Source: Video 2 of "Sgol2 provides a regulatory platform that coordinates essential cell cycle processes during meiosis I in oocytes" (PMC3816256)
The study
The authors compare oocytes from Sgol2 knockout mice with those from control littermates, and with knockout oocytes injected with normal or mutant Sgol2 mRNA, to test what Sgol2 does during the first meiotic division. Sgol2 was already known to protect centromeric cohesin and to interact with MCAK, a kinesin that depolymerises microtubules.

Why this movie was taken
It is the knockout case (label "SGOL2 Knockout"), to be compared with a control oocyte filmed in the same way. A single oocyte was injected at the germinal vesicle (GV) stage with mRNAs for H2B-mCherry (red, chromosomes) and GFP-MCAK (green, the MCAK protein), without added Sgol2, then released from IBMX arrest and filmed live. One panel; each frame is a projection of a confocal z-stack. The methods give 8 to 16 sections, 1.5 or 2.0 µm apart, every 5 to 10 min for 12 to 14 h; the exact interval for this movie is not stated. No clock or scale bar is visible in the frames supplied.

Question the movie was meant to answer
How do the chromosomes move and change shape, and where is MCAK over time, in an oocyte lacking Sgol2?

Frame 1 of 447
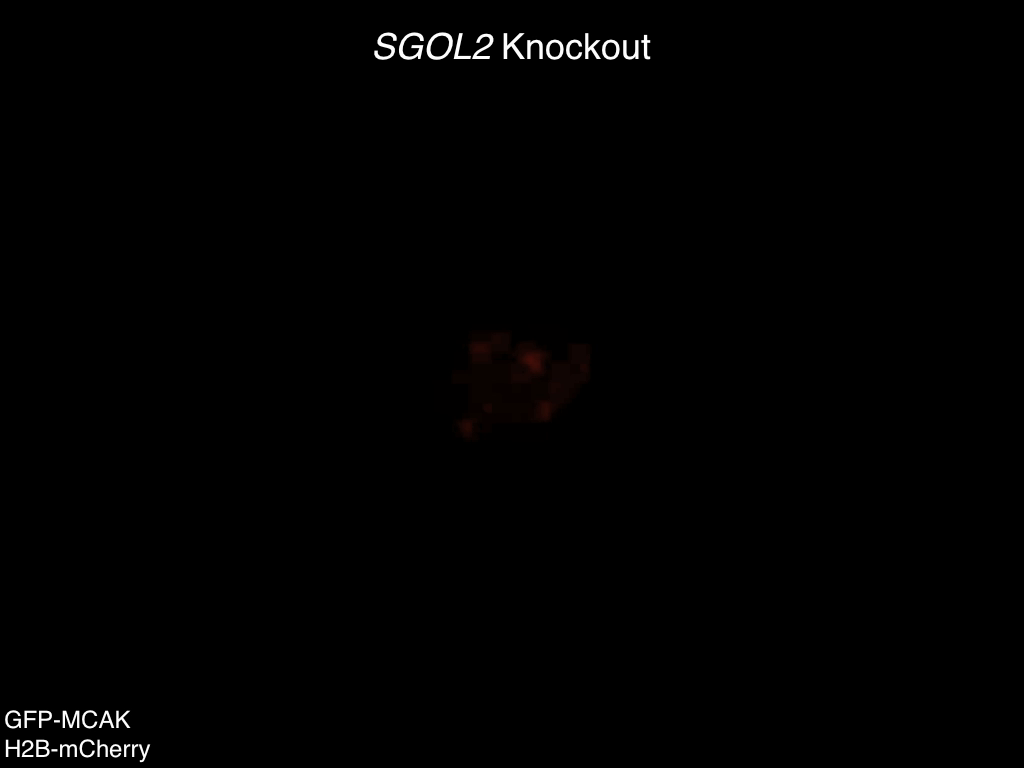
A mouse oocyte at the start of meiosis I holds 20 bivalents, each a pair of homologous chromosomes linked by crossovers and by cohesin along the arms. After release from IBMX, Cdk1 activity normally rises, the germinal vesicle breaks down, and a spindle assembles from many microtubule-organising centres. The bivalents then stretch and align as their kinetochores are pulled toward opposite poles. Separase finally cuts arm cohesin, while Sgol2 with PP2A shields centromeric cohesin so that sister chromatids stay together until meiosis II. MCAK, which depolymerises microtubules, is thought to help correct faulty kinetochore attachments. This oocyte lacks Sgol2, so the movie probes whether MCAK still reaches the chromosomes and whether the bivalents move and keep their shape normally.

For now the chromatin sits in one compact territory, with a few dense H2B-mCherry clumps around a fainter interior. This fits a germinal vesicle, or one just breaking down, with the clumps probably heterochromatin or early condensing bivalents; no separate bivalents or metaphase plate can be made out. H2B-mCherry is very weak, probably because little has yet been translated and loaded. GFP-MCAK is not detectable, which at this signal level says nothing yet about its recruitment.

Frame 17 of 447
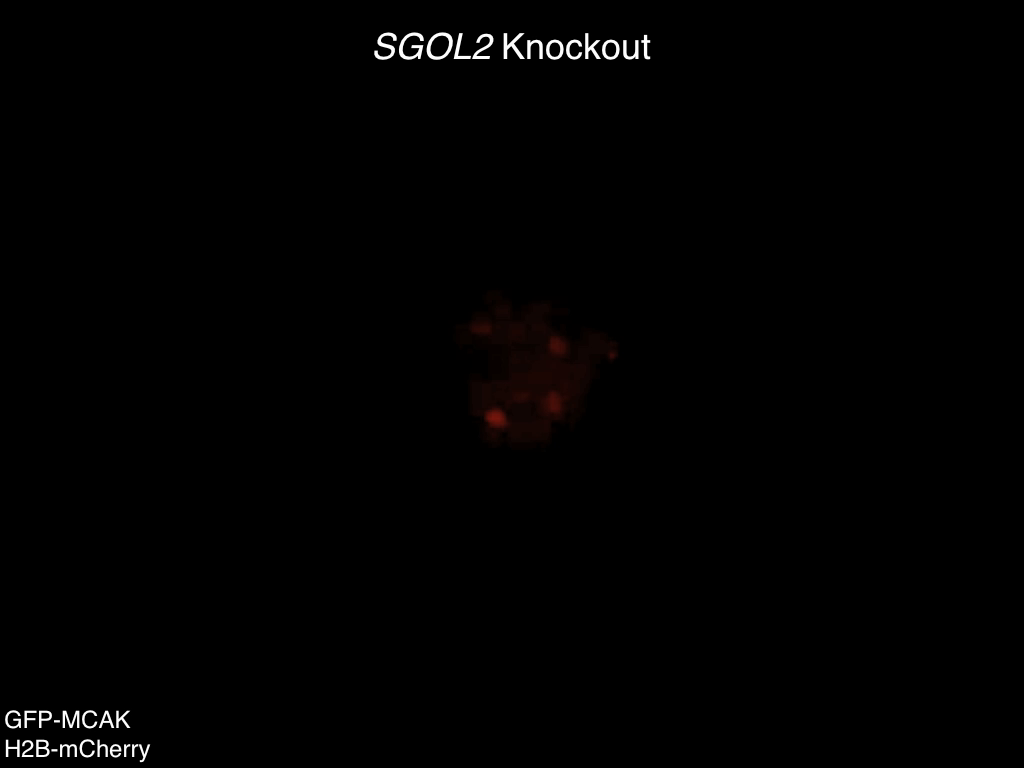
The oocyte is still loading newly made H2B-mCherry onto its chromatin. At equal brightening, both the dense clumps and the chromatin between them are stronger than before, as expected while injected mRNA is translated and the histone is incorporated. The chromatin territory also looks larger, but much of that is probably faint chromatin now rising above detection, so I would not read it as chromosomes dispersing.

Four or five dense foci persist in roughly the same arrangement, with modest shifts in position. They are probably clustered pericentromeric heterochromatin or early condensing bivalents, moved by slow rotation or drift of the nucleus. Spindle forces are not needed to explain this. No individual bivalents, ordered ring or plate have emerged, so the oocyte is still around the germinal vesicle stage or its breakdown, and the nuclear envelope itself is not labelled.

GFP-MCAK remains undetectable on the chromatin, still too early to attribute to the loss of Sgol2.

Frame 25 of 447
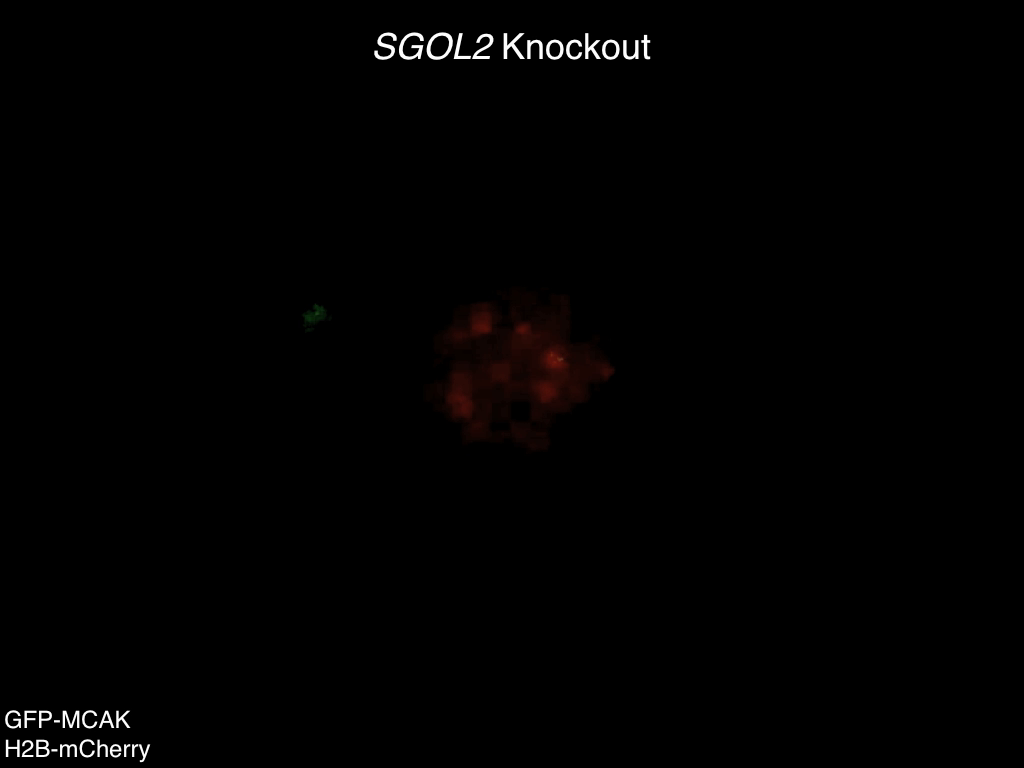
The oocyte now has enough GFP-MCAK for a first detectable signal, but most of it is not on the chromosomes. The clearest signal is a small, faint patch well away from the chromatin. It could be MCAK gathered at a cytoplasmic microtubule-organising centre, but a protein aggregate or autofluorescent material would look the same, and microtubules are not labelled. One dense chromatin focus also carries a tiny pale speck, where GFP may overlap H2B-mCherry. MCAK at a centromere is possible, but a single speck near the noise does not show recruitment, and its absence elsewhere says little at this expression level.

H2B-mCherry has risen mainly in the chromatin between the foci, so continued histone loading probably explains why the territory again looks larger. The main foci keep roughly their arrangement, with another now visible among them. Individual bivalents still cannot be resolved and no plate has formed, so I see no sign yet of spindle-driven movement.

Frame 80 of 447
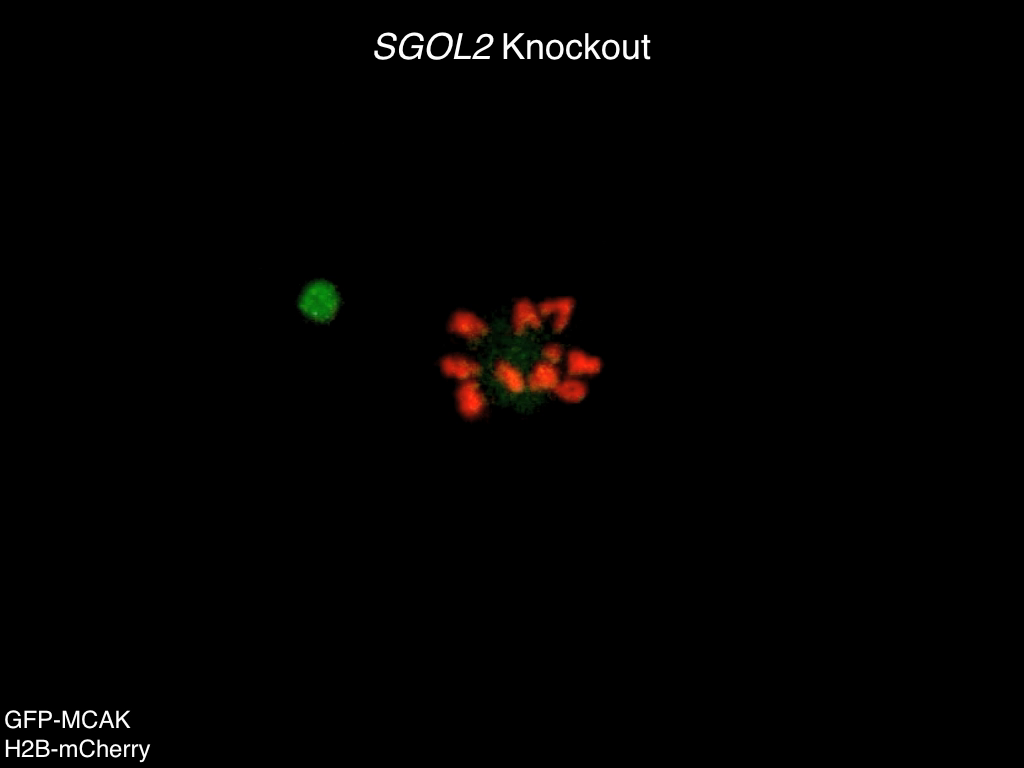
The oocyte has entered meiosis I, and its bivalents have become separate, compact bodies around what is probably the early spindle. Chromatin first resolved into thick strands and clumps, then drew together into a tight cluster, probably as the germinal vesicle broke down. The cluster then opened outward and individual bivalents emerged; about ten bodies are distinct, so others must overlap or lie outside the stack. In normal mouse oocytes, a growing microtubule ball moves bivalents to its surface at this stage, and this arrangement suggests the same happens without Sgol2.

GFP-MCAK now forms a faint haze among the bivalents, probably on or between spindle microtubules. Some inner bivalent ends overlap it, but projection could cause this, and I see no clear paired centromeric dots. With expression still rising, that is not yet evidence of failed recruitment.

The distant GFP patch is now a persistent, smooth sphere, making an aggregate or droplet likelier than the microtubule-organising centre I suggested.

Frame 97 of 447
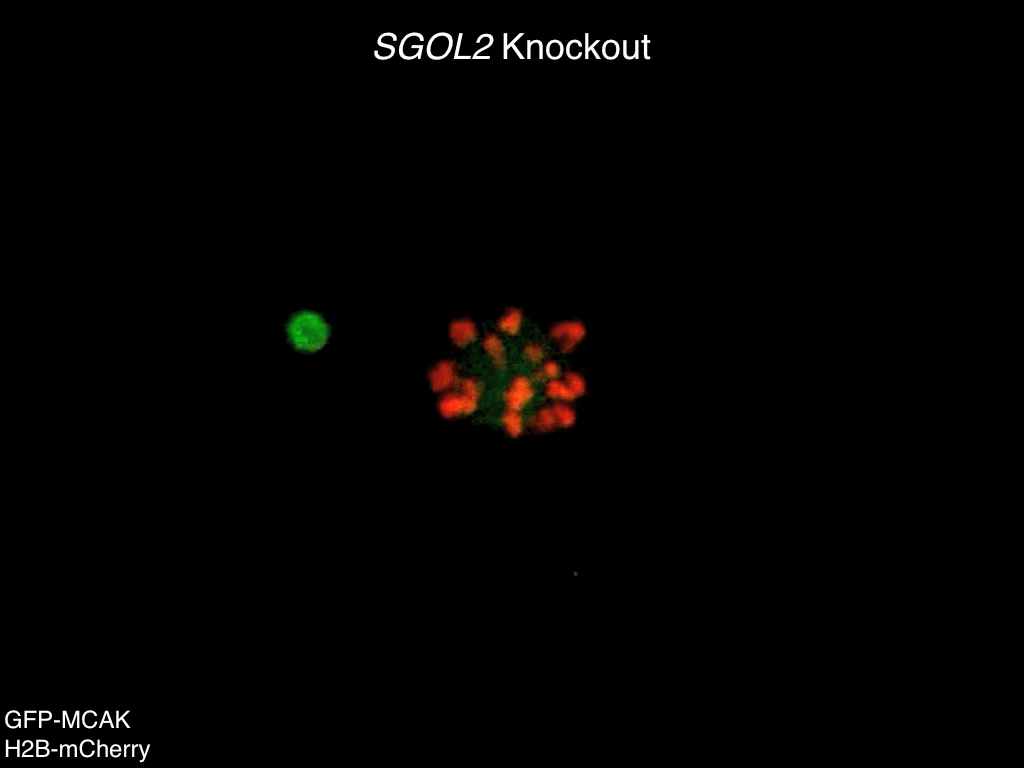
The bivalents are still jostling around the probable early spindle and have not started to line up. Individual bodies changed neighbours and orientation: a V-shaped bivalent at the edge became compact, and more bodies, about a dozen or more, can now be told apart, some lying over the interior. The cluster as a whole barely changed size, so this looks like local rearrangement rather than further outward spreading. Microtubule pushing and transient kinetochore attachments probably drive it, as in normal prometaphase I, although rotation of the whole group could also expose hidden bivalents.

GFP-MCAK haze now fills clearly more of the space between the bivalents, consistent with a growing microtubule mass or with continued translation. It still does not concentrate into paired centromeric dots. In a control oocyte filmed the same way, dots are not distinct either while the bivalents are at this early stage, so their absence here does not yet reveal an effect of losing Sgol2.

The cytoplasmic GFP sphere remains smooth and separate, supporting an aggregate or droplet.

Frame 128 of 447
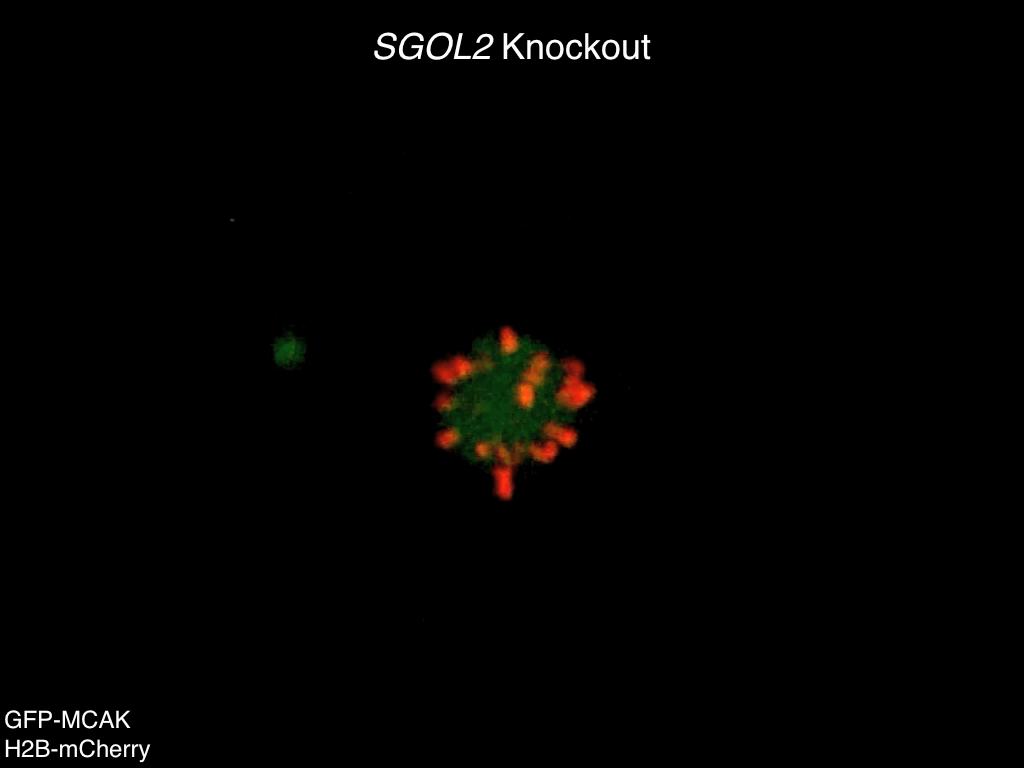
The bivalents are now spread mostly around the surface of what is probably a growing spindle ball, and they still lack a metaphase plate. Over this interval the cluster opened outward, mainly along one axis, and its GFP-MCAK-filled interior became wider and rounder. Growing microtubules probably push chromosome arms outward. In normal mouse oocytes, bivalents form a belt around the spindle before they align, and an end-on belt could look like this. One elongated bivalent points radially outward beyond the haze, so it is not lined up with its neighbours.

The interior cleared of several bivalents only late, just as the cytoplasmic GFP sphere became abruptly smaller and dimmer. A shift out of the imaged stack could explain both, so I would not read this as lost chromosomes or a dissolving sphere.

GFP-MCAK is clearly enriched in the spindle region, so the protein is available there, yet it forms no distinct centromeric dots. The control oocyte also keeps GFP-MCAK mostly diffuse while its bivalents first spread over the ball, so this is not yet a difference that can be credited to the loss of Sgol2.

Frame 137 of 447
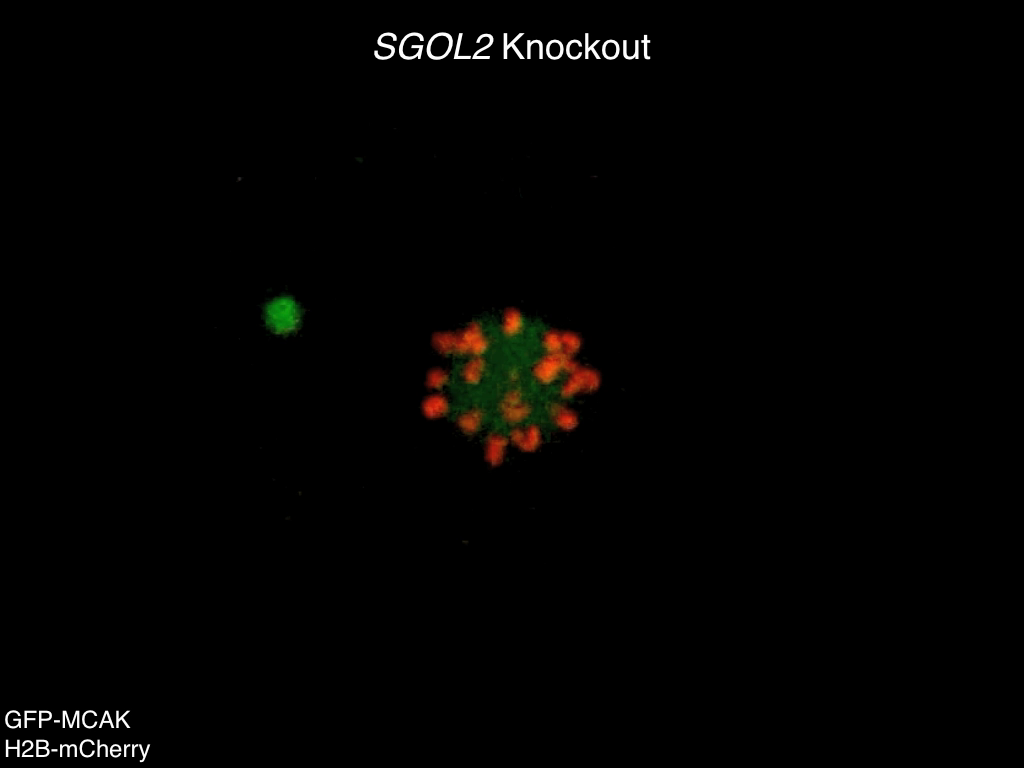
The bivalents remain in prometaphase I, held around the surface of the probable spindle ball and still not gathered onto a plate. The outlying bivalent that pointed radially outward now sits closer to its neighbours and looks shorter, so it was probably drawn in or tilted by microtubules rather than lost. Elsewhere, bodies changed spacing and orientation, but the ball hardly grew, so the outward spreading has slowed and local jostling continues.

Several bivalents again lie over the interior, and about fifteen bodies can be told apart. The cytoplasmic GFP sphere regained its brightness over the same interval. Their joint return supports a focal shift as the cause of the earlier dimming and clearing, and suggests that bivalents cover the ball's surface, rather than only an end-on belt as I proposed.

GFP-MCAK stays diffuse among them. Some bivalents overlap it, but none carries distinct paired centromeric dots, which still does not set this oocyte apart from a control at the same stage.

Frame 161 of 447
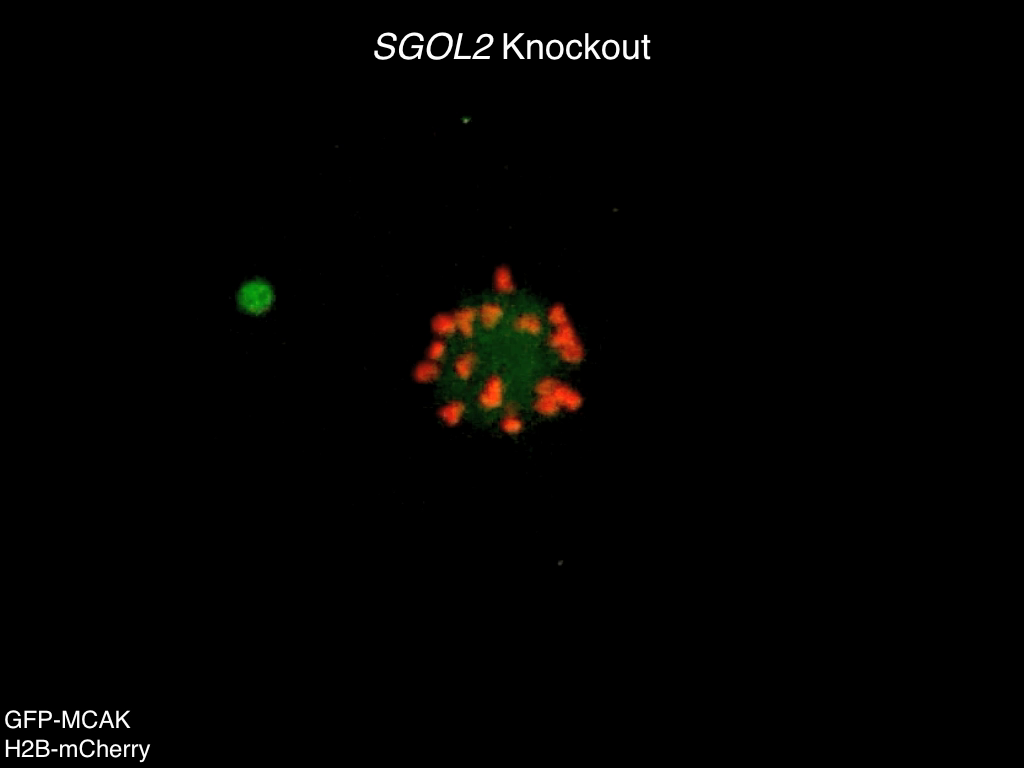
The bivalents are still in prometaphase I, moving individually over the probable spindle ball without converging on a plate. A two-lobed bivalent near the middle became more compact and moved toward the rim, and others also shifted outward, leaving the centre of the ball clearer. The cytoplasmic GFP sphere stayed bright this time, so a large focal shift is a less likely cause than real sliding along microtubules, although some rotation of the ball could contribute.

One rim bivalent moved steadily outward and now sits just beyond the GFP-MCAK haze, pointing radially. Microtubule pushing on its arms, without balanced pulling on both kinetochores, probably explains this. The ball itself hardly grew, and its bivalents show no consistent stretching along a shared axis, so stable biorientation is not yet evident.

GFP-MCAK remains diffuse. Even the well-separated outer bivalent carries no distinct centromeric dots, and lying outside the haze, it makes that absence easier to see. In the control, dots become distinct only gradually as the bivalents spread and begin to stretch, so the stretched stage will be the better test.

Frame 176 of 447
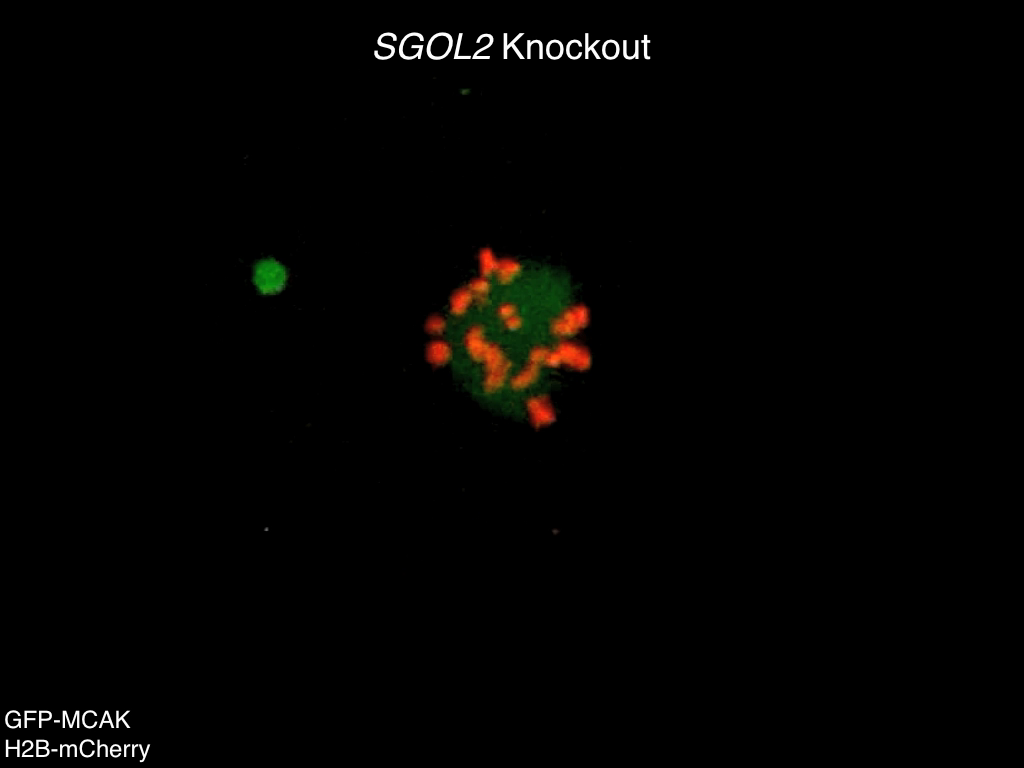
The spindle ball is probably starting to become bipolar. GFP-MCAK haze now extends past the bivalents on two roughly opposite sides, most clearly on the side away from the cytoplasmic sphere, so the ball looks slightly elongated. Most bivalents lie in a broad, uneven band across it, leaving those two ends largely bare. In normal mouse oocytes, motors sort microtubules into two poles while bivalents shift toward the equator, and this fits that step. It came mostly late in the interval while the sphere kept its brightness, so a large focal shift is unlikely, although rotation of the ball could mimic it.

Congression is incomplete: bivalents still jut from the rim, and their long axes point in different directions. A two-lobed one near the centre lies across the proposed spindle axis, so stable biorientation is not evident.

GFP-MCAK stays diffuse, without distinct paired centromeric dots, even on bivalents outside the haze.

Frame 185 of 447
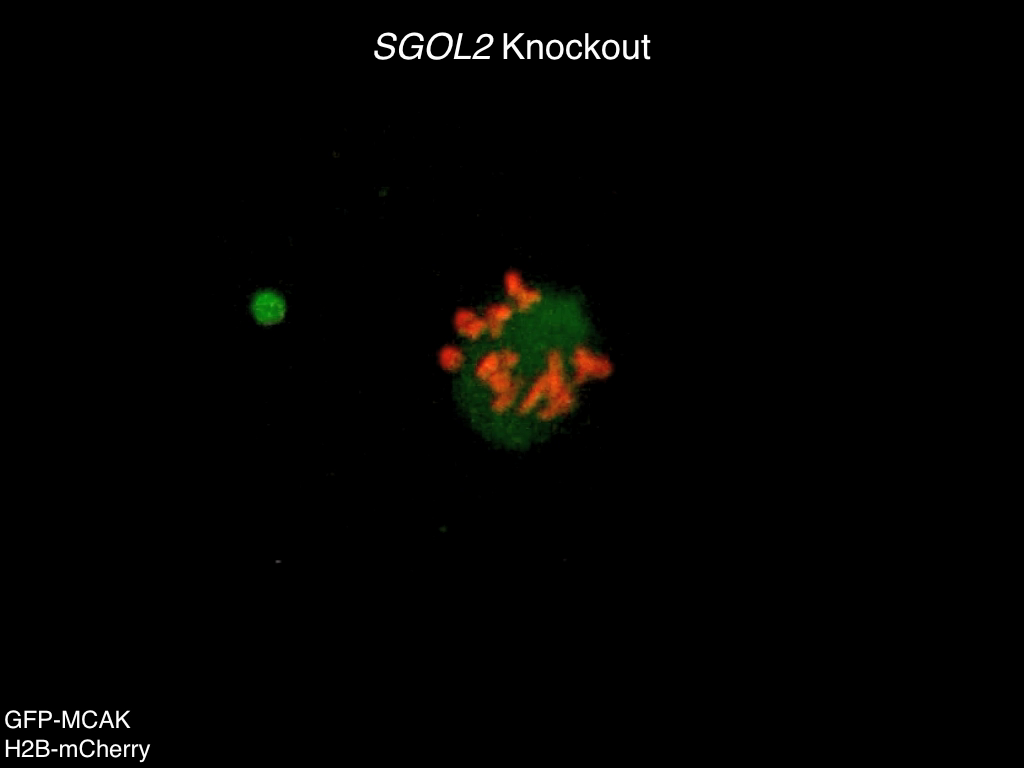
The bivalents are drawing toward the middle of the probable spindle, and some now look stretched along its axis. The outlier near the far edge of the GFP-MCAK haze is no longer separate, and a group of elongated bivalents now lies just inward of its former place, so it was probably pulled in. The small two-lobed bivalent near the centre has also become indistinguishable, probably turned or moved among its neighbours. Slender bodies in this group point roughly toward the two bare ends of the haze, as expected if kinetochores are beginning to be pulled toward opposite poles. This supports the emerging bipolarity I proposed, although rotation could also reveal their long axes.

Alignment remains incomplete: several bivalents still jut from the rim on the side facing the cytoplasmic sphere, and their orientations differ. The chromosomes and sphere shifted together, so that part is drift.

GFP-MCAK still fills the spindle region diffusely, without distinct centromeric dots even on these stretched bivalents.

